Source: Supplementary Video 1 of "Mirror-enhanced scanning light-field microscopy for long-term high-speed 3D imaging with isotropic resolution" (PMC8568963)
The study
The authors work on scanning light-field microscopy (sLFM), which records a whole 3D volume at once through one objective. They place a tilted mirror under the sample so that one image also holds a mirror view (MiSLFM), and test both methods on cultured cells, Dictyostelium and zebrafish.

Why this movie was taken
It is the test on fast blood flow in a living animal. The tail of a 3-day-old zebrafish larva, paralysed and embedded in agarose on the mirror, was imaged with a 20×/0.5 NA water objective. Green: blood vessels (flk:EGFP), imaged only once and overlaid afterwards. Red: blood cells (gata1:DsRed), imaged at 18 volumes per second. Left: sLFM reconstruction; right: MiSLFM reconstruction, both as 3D renderings in a grid box. White dots are not explained; they may be spots from automatic cell tracking (Imaris). The printed clock runs from 0.0 to 14.5 s. Scale bars are labelled 50 µm.

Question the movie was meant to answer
How do the vessel walls and moving blood cells look in 3D in each reconstruction, and how well can individual cells be detected and followed?

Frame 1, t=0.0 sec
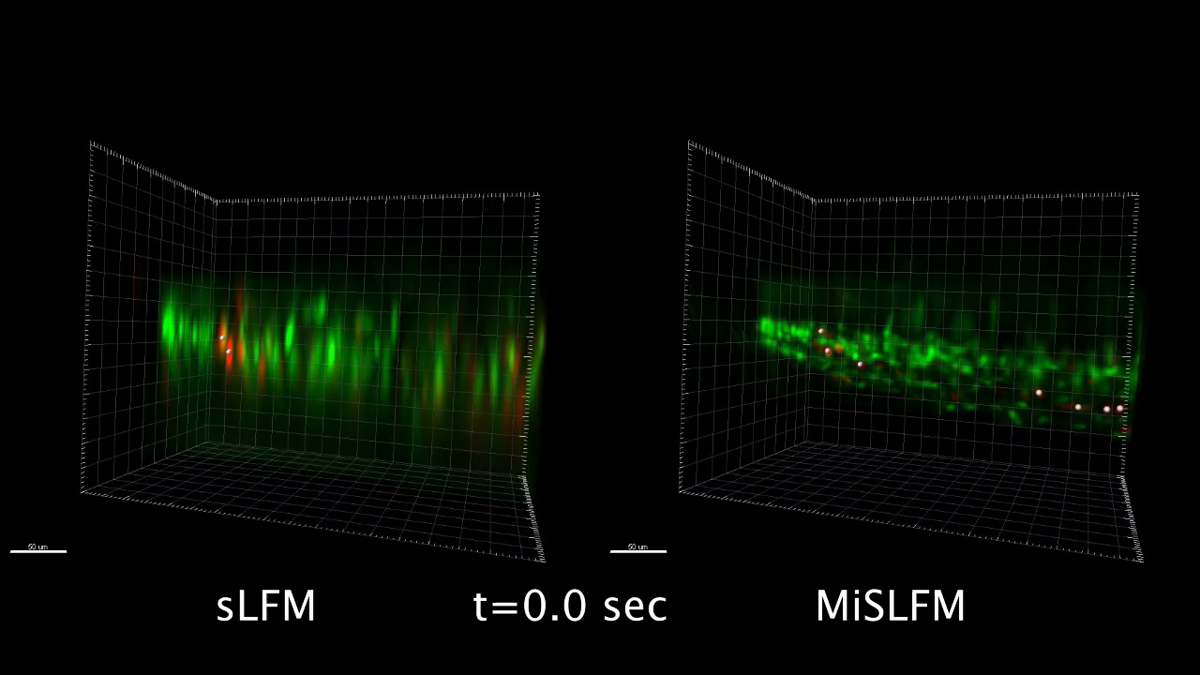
The zebrafish tail carries a closed circulatory loop. The dorsal aorta takes blood toward the tail tip, the caudal vein and its plexus return it, and fine intersegmental vessels run between the muscle blocks. Endothelial cells lining these tubes express EGFP from the flk (VEGF receptor 2) promoter, while gata1:DsRed marks mainly erythrocytes, which at this age are nucleated and carried passively by the plasma. In larvae of this age the heart typically beats two to three times per second, so arterial cells surge with each beat and venous cells move more steadily. Eighteen volumes per second should sample each beat several times, testing whether single cells can be followed. The endothelium was recorded once, so it is a fixed map that cannot show vessel walls pulsing.

At the start, erythrocytes already lie among the vessels, as expected of a perfused tail, though one frame cannot show flow or its direction. The endothelium forms a thin, patchy, partly layered band in MiSLFM; in sLFM both endothelium and blood cells stretch into columns along depth, an optical effect that hides lumens and merges neighbouring cells. Seven dots, probably detected cells, sit along the MiSLFM vessels, against two in sLFM. I cannot yet assign them to artery or vein.

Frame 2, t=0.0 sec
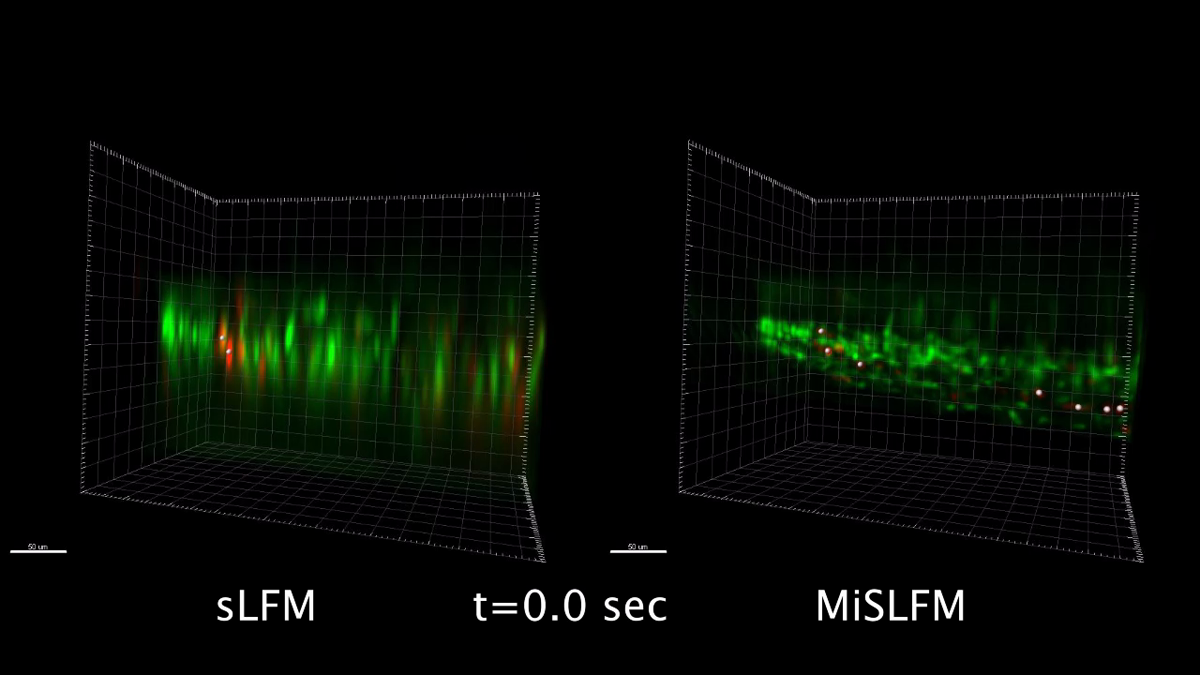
The erythrocytes did not visibly move: every DsRed cell and every dot keeps its place, and the clock still reads 0.0 s. This is probably the same volume shown twice, so it is not evidence that blood has stopped or that the heart is between beats. Even one real volume interval, about 56 ms, would normally carry arterial cells a visible distance at the speeds known for larvae of this age.

The still view does support reading the dots as detected blood cells, since in MiSLFM the three toward one end of the vessel band each lie on or beside DsRed signal. Several other DsRed patches nearby have no dot, so detection looks incomplete, perhaps because dim or closely packed erythrocytes are missed. Flow direction, and with it artery or vein, remains open until cells change position.

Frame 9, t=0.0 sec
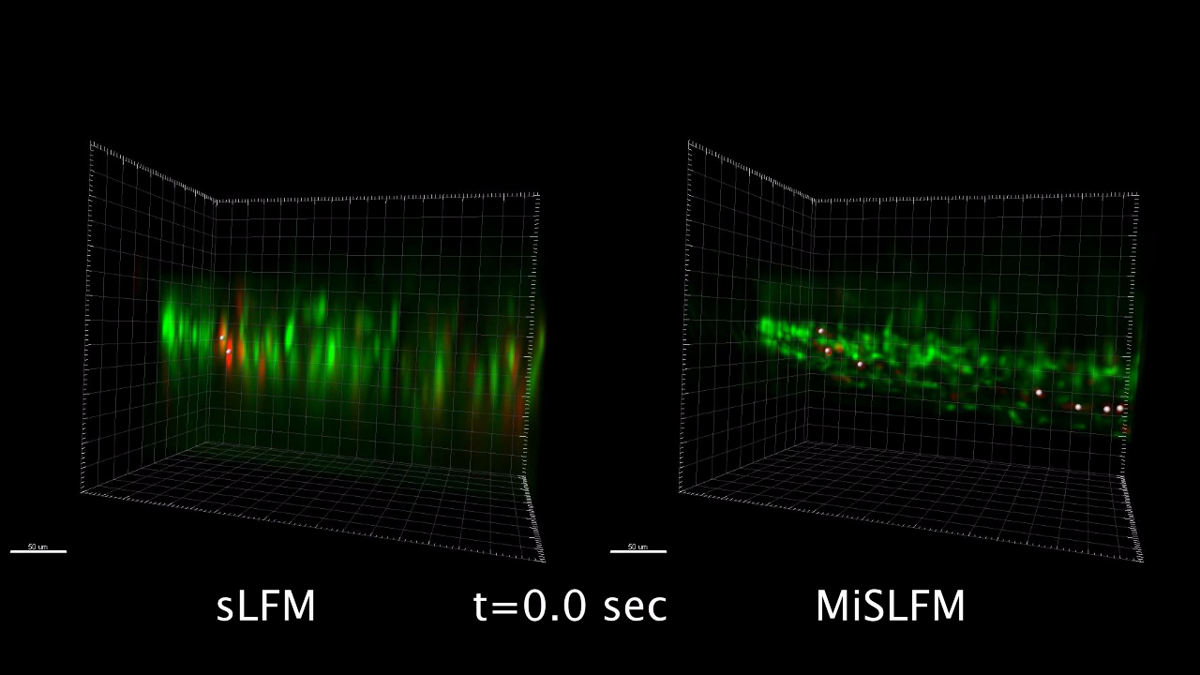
The blood cells again hold their places: no erythrocyte or dot shifts in either reconstruction and the clock stays at 0.0 s. The movie is most likely still holding its first volume, so this says nothing about heartbeat or flow.

The held volume does allow the same cells to be compared between methods. The two sLFM dots lie at nearly the same positions along the tail as two of the MiSLFM dots, so they are probably the same two erythrocytes, and in sLFM they sit on the brightest DsRed columns. At the positions of the other five MiSLFM dots, sLFM shows weaker, depth-smeared DsRed with no dot; the nearest of these columns is still more than half as bright as the dotted ones. Those cells are therefore probably present in both reconstructions. In sLFM their signal is spread in depth and merged with that of neighbours, so they are not picked out. Brightness alone is not the rule, since a third bright column beside the dotted pair also has no dot. The difference in dot number would then reflect detectability, not a difference in the blood itself.

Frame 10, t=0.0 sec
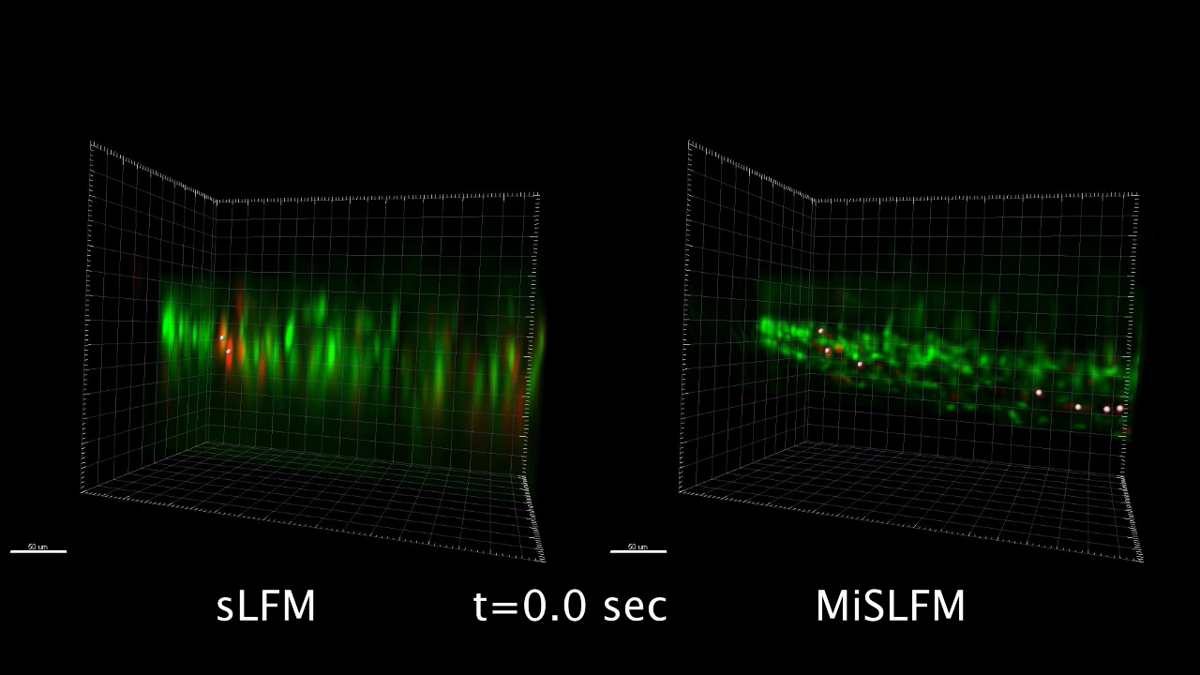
The erythrocytes again keep their positions in both reconstructions and the clock has not advanced, so the movie is most likely still holding its first volume, and flow and heartbeat remain untested.

In the MiSLFM view, the endothelium toward one end of the band separates into an upper and a lower layer with a darker gap between them. Several DsRed cells lie in or beside this gap, where blood would be expected if the layers are opposite walls of one lumen. The layers could equally be two neighbouring vessels, and only the cells' paths will tell these apart. One undotted DsRed patch near the lower layer is drawn out along the vessel axis. It could be two erythrocytes in file, or one fast cell smeared by its own movement while the volume was collected. Either would make it harder to detect as a single cell.

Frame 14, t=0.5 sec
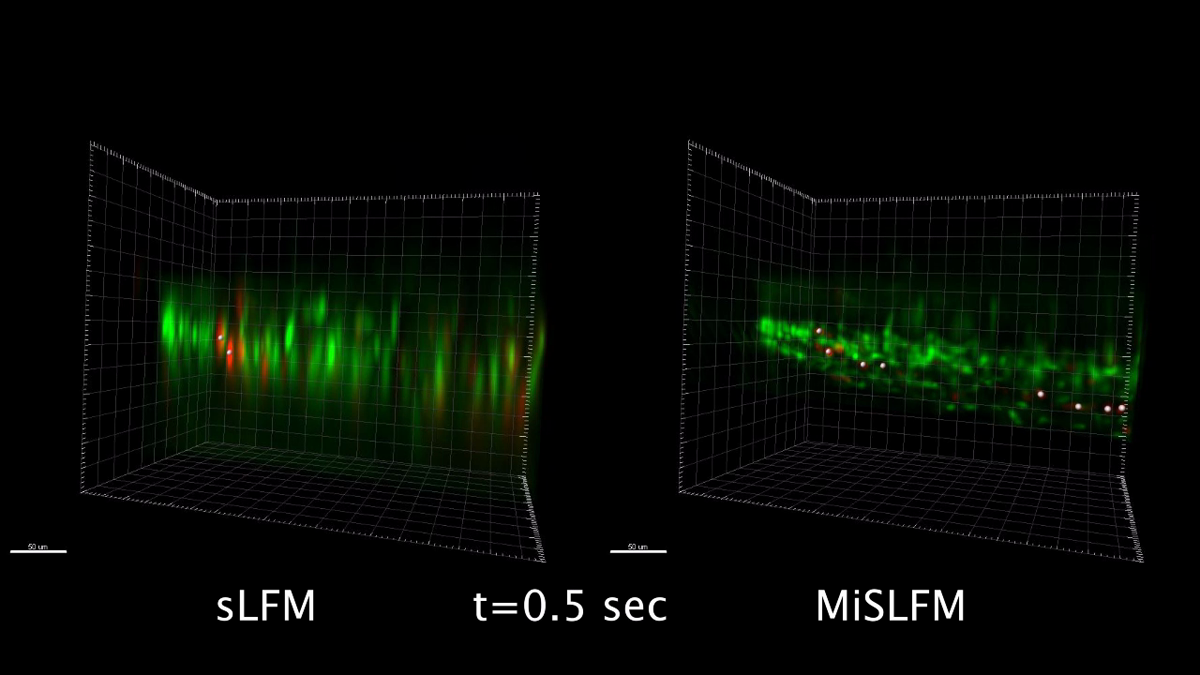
The blood cells have moved for the first time, but only slightly. Most dotted cells shift by about 1-3 µm along the tail in a single step as the clock changes to 0.5 s, then hold, so the earlier stillness was indeed a repeated volume. The uppermost dotted cell of the cluster shifts toward the near end of the vessel band, while its neighbours shift the other way. Both reconstructions show this opposition, so it is probably real and would fit oppositely flowing vessels, though shifts this small could also be local jostling.

If the clock is right, these cells average only a few µm/s, against peaks of 1.5-2.5 mm/s measured in the dorsal aorta of embryos a day younger (PMC1955438). They may be slow erythrocytes near the end of the circulatory loop or in the venous plexus, or gata1-positive cells lodged in the caudal haematopoietic tissue. Faster erythrocytes could have come and gone unseen between displayed volumes.

MiSLFM also gains an eighth dot beside the cluster. A dim DsRed patch already lay about 3 µm away in the first volume, so this is probably a cell newly detected, not one newly arrived; sLFM still has two.

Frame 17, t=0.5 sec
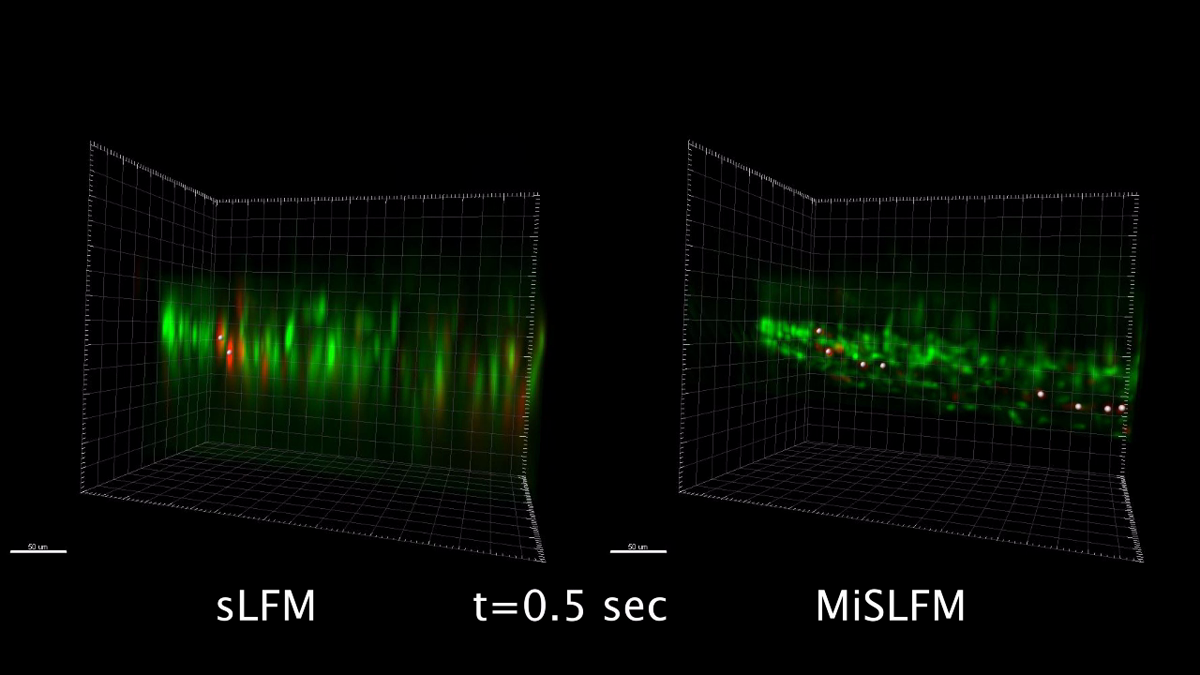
The blood cells did not visibly move: all eight dotted cells in MiSLFM and both in sLFM keep their places and the clock still reads 0.5 s. The second volume is probably being held as the first was, so this is not evidence of stopped flow or a pause between heartbeats.

The hold bears on the slow speeds I estimated earlier. If successive displayed volumes are really 0.5 s apart, about nine recorded volumes are skipped at each step, and a fast arterial erythrocyte could cross much of the field unseen. If they are instead consecutive volumes shown slowly, shifts of 1-3 µm would mean roughly 20-50 µm/s, which is plausible for slow venous or capillary blood.

In sLFM, DsRed and EGFP overlap in an undotted column beside the two dotted cells. This is more likely an erythrocyte and nearby endothelium smeared together in depth than one cell expressing both reporters.

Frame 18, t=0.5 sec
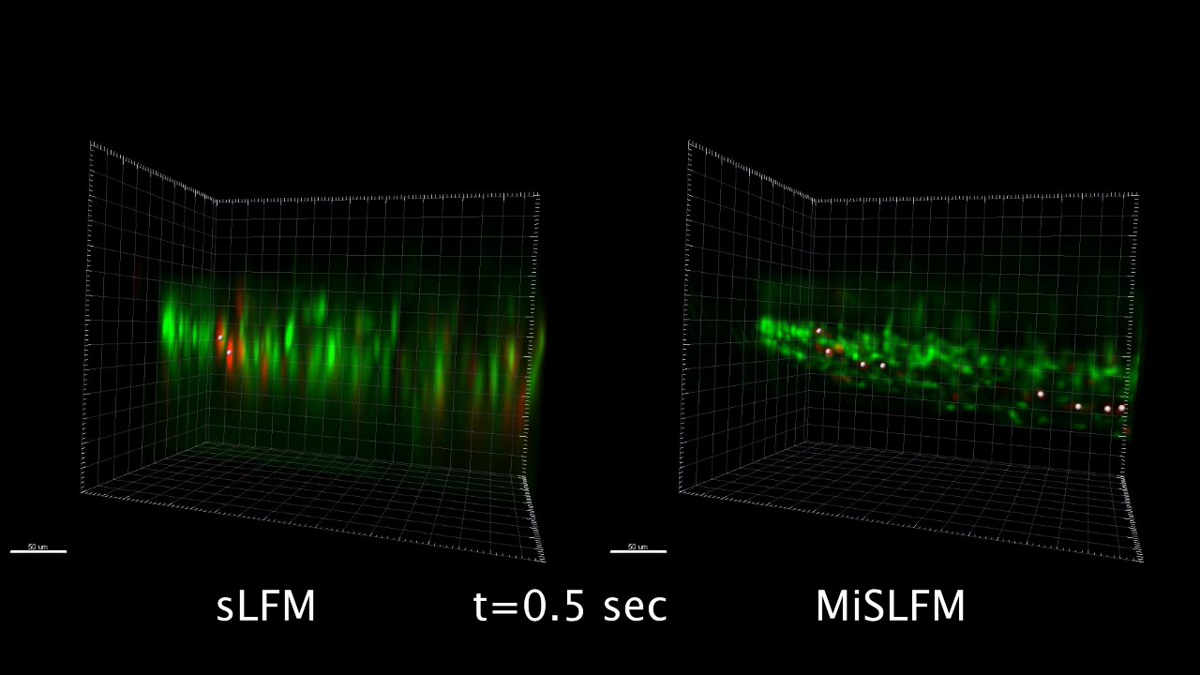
The erythrocytes again hold their places in both reconstructions and the clock stays at 0.5 s, so this is most likely still the second volume and says nothing new about flow or heartbeat.

The held volume does weaken one earlier suggestion. In MiSLFM a drawn-out, undotted DsRed patch still lies beside the lower endothelial layer, much like the one in the first volume. A single fast erythrocyte smeared by its own motion should have moved on, so slow cells in file, or a cell lodged against the wall, now seem more likely, unless a new cell has replaced it.

Beside the dotted cluster, another undotted DsRed patch overlaps EGFP even in MiSLFM. Probably a blood cell lies close to the endothelium or in line with it in this view. Because the vessels were recorded separately, the overlap alone cannot show contact.

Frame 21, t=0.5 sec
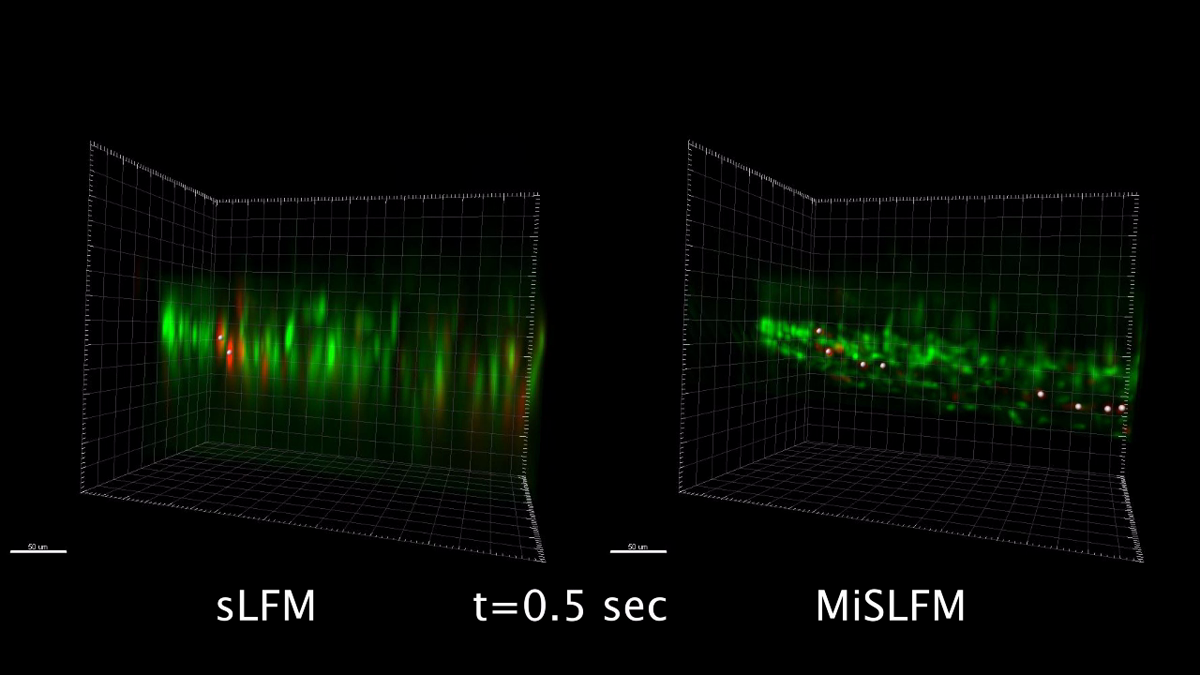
The blood cells again did not visibly move: all eight dotted cells in MiSLFM and both in sLFM keep their places, and the clock stays at 0.5 s. The second volume is most likely still being held, so flow and heartbeat remain untested.

The dots differ in how well DsRed supports them at this moment. In MiSLFM, three of the four toward the near end of the vessel band have DsRed signal around or beside them. The fourth, the outer of the pair lying between the upper and lower endothelial layers, shows little around its dot. The marker itself can hide a small cell, however, and in the first volume a dim, compact DsRed patch lay undotted almost at this place. The dot therefore probably marks a real but dim erythrocyte, since DsRed level can vary with cell maturity. The dot count is still not a direct count of blood cells, because several DsRed patches go unmarked.

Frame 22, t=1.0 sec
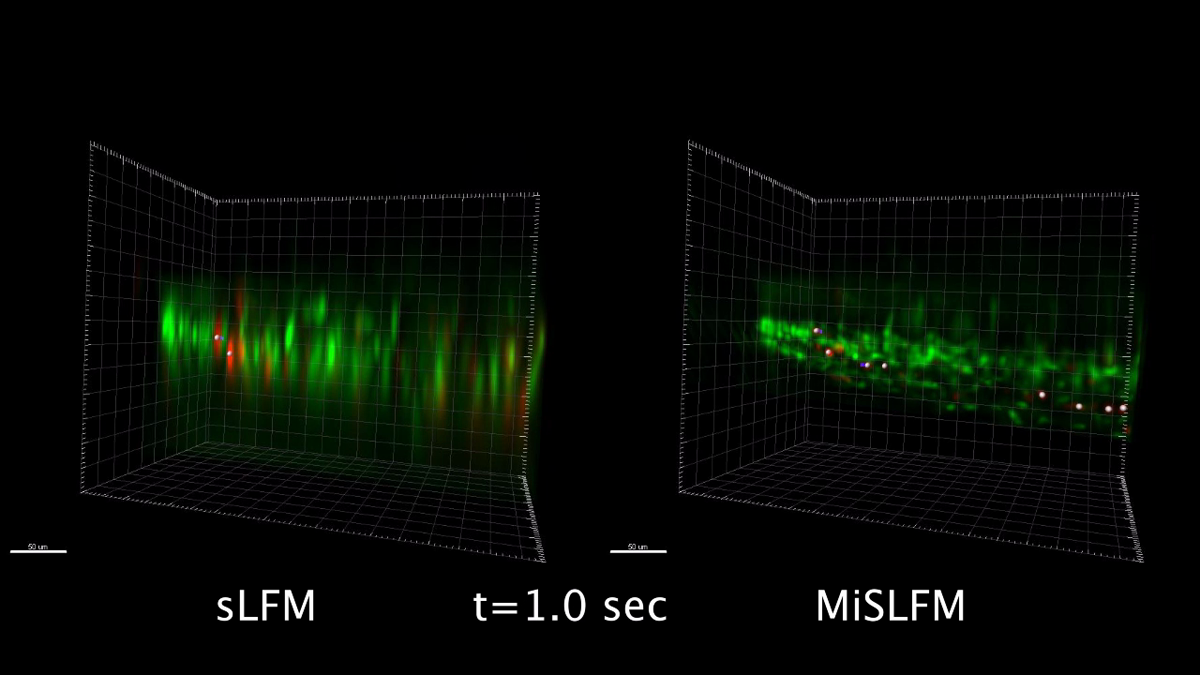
Blood cells are now moving along the tail in opposite directions. As the clock reaches 1.0 s, the uppermost dotted cell of the cluster again shifts about 2-3 µm toward the near end of the vessel band in both reconstructions, and in sLFM its DsRed column shifts with it. At the far edge, an undotted DsRed cell in the upper part of the band also shifts about 2-3 µm toward the near end in both reconstructions. In the lower part, the inner cell of the MiSLFM pair moves about 4 µm the other way and the outer cell 1-2 µm, as do the far dotted cells by about 1 µm. Agreement at both ends of the band weakens my local-jostling reading and favours two oppositely flowing vessels, though which is artery or vein is still unclear. Short trails now behind the fastest dots support reading them as tracked cells.

The second dotted cell hardly shifts, nor does the undotted DsRed column next to it. These could be slow or lodged gata1-positive cells, perhaps in caudal haematopoietic tissue, or a fixed background signal. A fast arterial stream is not apparent, and the uncertain volume spacing leaves true speeds open.

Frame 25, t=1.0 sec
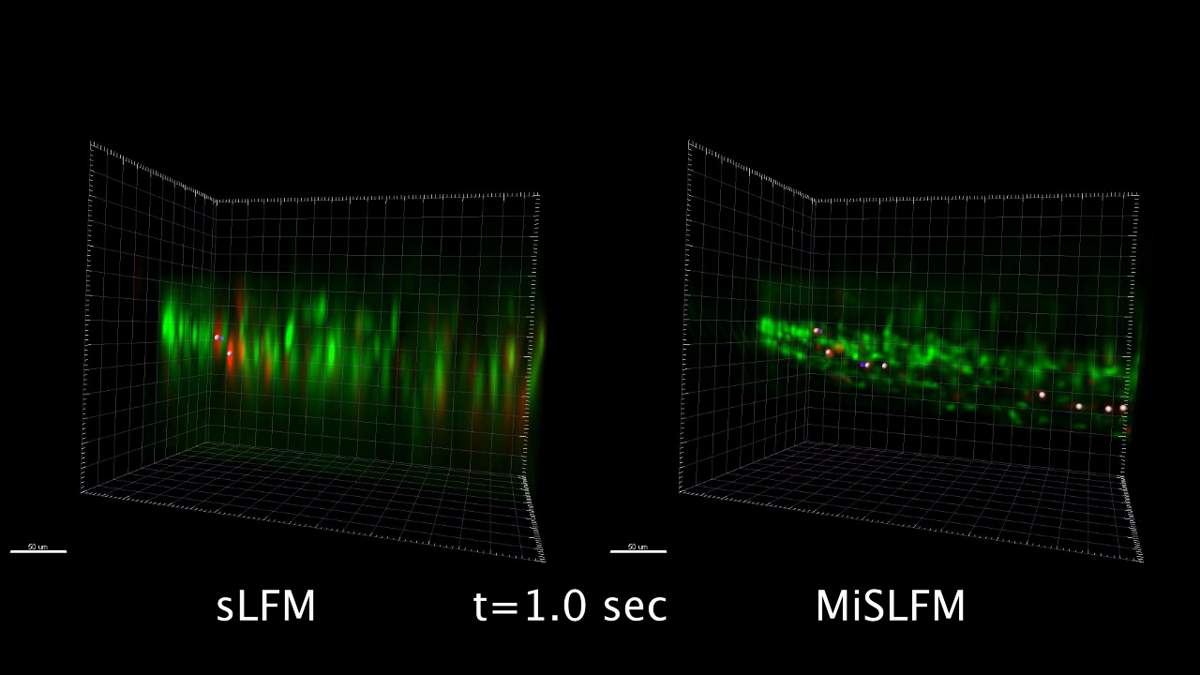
The blood cells did not visibly move: all eight dotted cells in MiSLFM and both in sLFM keep their places at 1.0 s. The third volume is most likely being held, so this is not a pause in flow.

The held volume does show how differently two neighbouring blood cells behave. In sLFM the upper dotted cell carries a short trail on the side away from the near end of the vessel band, matching its movement toward that end. The second dotted cell, less than 20 µm away in this view, has the brighter DsRed column but no visible trail. Cells carried in the same stream should move at similar speeds, so these two probably lie in different vessels, or the second is held at a wall or in haematopoietic tissue outside the flow. Because sLFM smears depth, their true separation is uncertain. A bright, nearly stationary cell is also the easiest to detect, so the dots may under-represent fast erythrocytes.

